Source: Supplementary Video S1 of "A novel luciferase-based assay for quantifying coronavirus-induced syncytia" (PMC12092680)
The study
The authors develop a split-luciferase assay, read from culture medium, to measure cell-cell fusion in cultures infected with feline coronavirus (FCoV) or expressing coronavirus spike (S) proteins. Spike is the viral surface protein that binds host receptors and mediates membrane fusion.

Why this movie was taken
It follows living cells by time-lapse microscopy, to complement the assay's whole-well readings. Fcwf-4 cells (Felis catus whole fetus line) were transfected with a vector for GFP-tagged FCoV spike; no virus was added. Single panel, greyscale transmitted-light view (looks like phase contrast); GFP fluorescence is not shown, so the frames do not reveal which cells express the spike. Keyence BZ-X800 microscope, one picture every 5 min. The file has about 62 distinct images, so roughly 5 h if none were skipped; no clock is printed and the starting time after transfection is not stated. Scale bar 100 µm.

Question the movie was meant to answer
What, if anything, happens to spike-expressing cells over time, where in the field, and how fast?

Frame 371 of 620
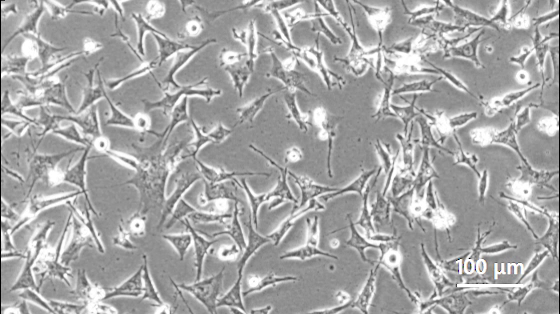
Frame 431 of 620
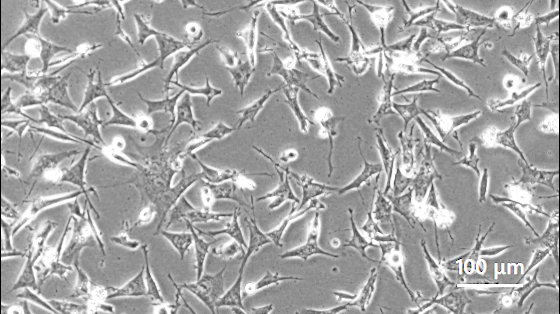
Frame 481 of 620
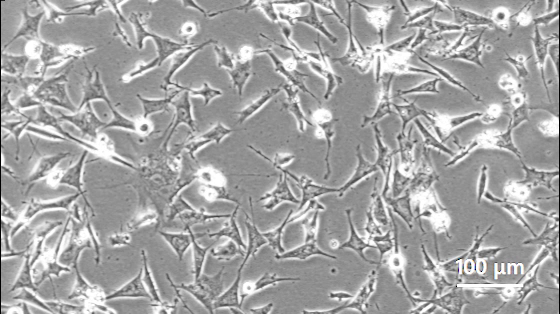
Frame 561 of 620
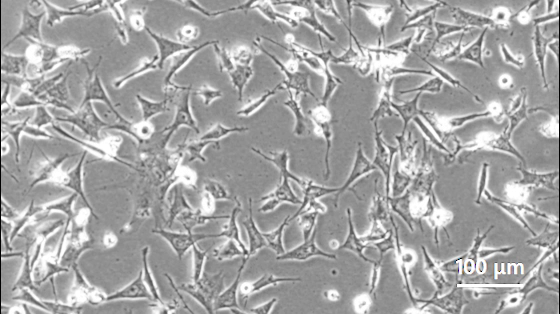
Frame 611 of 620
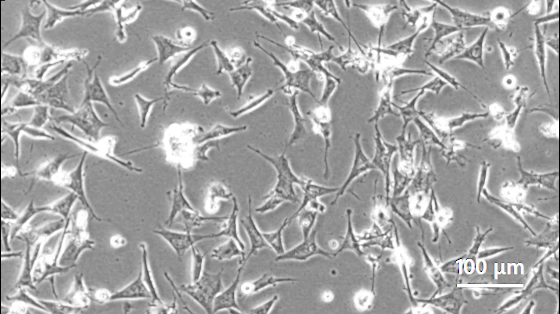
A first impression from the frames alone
The sheet collapses in one direction, toward its attached upper-right side, and drags along cells lying on it. Frames: the thin sheet first narrows into a vertical granular strip (593). By 611 it is a compact bright mass up and to the right of the old sheet centre, roughly 50 µm away by the scale bar. Bare substrate is left below and to the left, with thin tethers. Spread cells at upper right stay attached to the mass. Known: a contractile cortex recoils toward its strongest anchors when adhesions fail elsewhere. Inference: the free left and lower edges probably let go first, and the sheet was under stored tension, so this is an adhesion failure with a preferred direction rather than even shrinkage. The notes describe the collapse but not its direction. Growth over hours followed by loss within minutes suggests a threshold, possibly that adhesion does not keep pace with the pooled contractile cortex.

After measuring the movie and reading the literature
Fused cell gathers, then springs aside
In one giant cell made by a cat coronavirus spike protein, most of the moving parts drew inward over about ten minutes, and in the next five-minute gap the cell became a bright clump about 40 to 60 µm up and to the right; its cause was not tested.

The movie follows one identified syncytium, left of centre, in feline cells given a GFP-tagged coronavirus spike. The first reader saw its sheet collapse toward the upper right, and inferred that free left and lower edges failed first with recoil toward cells that held. Everything here rests on one event and one five-minute step, so the cause cannot be tested.

The end point is real. Between frames 601 and 611 the sheet becomes a compact bright mass, 59 µm from the centre of the preceding sheet outline, up and to the right (54-64 µm when the outline is varied). If every merging cell is counted, the shift is 38 µm (32-44). The image is steady, other bright objects show a median displacement of zero, and this is the largest local change in the movie.

The path there is mixed. In images 58 to 59, 51 of 132 tracked patches in and around the sheet moved inward and 7 outward, against none of 240 in two control areas. The next interval gave 35 inward and 8 outward of 104. The sheet-outline centre moved only about 10 µm from image 56 to 60. Several results count against a tidy inward stage. In images 55 to 58 there was no net gathering (32 inward, 27 outward of 135); instead the left half moved up, which agrees with the first reader. The lower-right quadrant hardly gathered, and a slow inward bias was already present in images 48 to 52.

The order of edge release is not resolved. Lower-left and right-hand landmarks crept by similar amounts, and the lower-left bead persisted until the sheet's last ten minutes. Two patches on right-hand spindle cells moved no more than a pixel per image, so nothing shows that they carried load. The clearest upper-right link, a Y-shaped cell, was lost into the mass, as were the ring-shaped cell and a bright body.

I favour contraction of a partly attached syncytium followed by failure of its last contacts. Tension, contractility and recoil along the Y-shaped cell are inferred. Movement of a loosened, tethered body, or death before detachment, remains possible.

The authors report that this syncytium detached within 10 min and print these images in Fig. 5b, with the displaced mass marked. Figs 4 and 6 show gathered or clumped S-GFP syncytia, and Supplementary Fig. 3 holds no microscopy. Rounding driven by actomyosin after partial adhesion loss is established for single cells. What is left is a small mechanical detail of a published event, seen once.

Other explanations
Rivals 1-3 can overlap with the favoured account and with each other, so the figures do not sum to 100%.
1. Detached body floating or tumbling on its tethers. FOR: tall saturated mass, single final image. AGAINST: median displacement of other bright bodies is zero. About 30% for the direction of the jump.
2. Even shrinkage of a larger merged body. FOR: offset falls to 38 µm when all merging cells are counted. AGAINST: the outline range, 32-44 µm, excludes zero. About 15% as a full account.
3. Death first. FOR: HeLa spike syncytia rupture by pyroptosis (PMC8384103); S-GFP wells have viability 0.19 of control (Fig. 4c). AGAINST: no obvious ballooning or dispersal, but this was not measured and there is no dye. About 30%, compatible with contraction.
4. First reader's account: free left and lower edges fail first, recoil to upper-right cells that hold. FOR: left half moves upward in 55->58 and bare substrate is left at the lower left. AGAINST: lower-left and right landmarks creep at similar rates; the lower-left bead persists to image 59; the Y-shaped cell does not hold; right-hand cells show no load. About 20%.
5. Drift, focus or splice: not supported, since surroundings stay still.

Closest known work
Nearest: PMC12092680, the source (passages opened; Fig. 5b). Same event, reported as detachment within 10 min with displacement visible. Left as new: only patch-level description of gathering before the jump, in one event.
PMC10165398 (passages opened): partial adhesion loss triggers ROCK/actomyosin remodelling that furthers rounding, leaving retraction fibres. Same kind of mechanics; single HeLa cells detached by enzyme, not syncytia.
PMC8384103 (passages opened): spike syncytia of HeLa cells grow and rupture by pyroptosis; different end point.
PMC11852777 (passages opened): measles infectious centres detach as a unit, with contraction of neighbours proposed; epithelium.
PMC5425256 and PMC13274700: search openings only; virus-induced contraction of single cells, and anisotropic contraction of detaching fibroblast sheets.

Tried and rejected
My earlier wording, inward gathering for 30-45 min and right lobe first, is withdrawn: patch tracks show net gathering clearly only in images 58-60, none in 55-58, and both edges creep together. Automatic left-edge detection: too noisy. Template tracking of ring and Y-shaped cells in the last step: scores 0.33 and 0.24, not used. Last landmark steps with scores near 0.5 not used. Drift, flow and splicing tested and not supported. Searches gave no direct match.

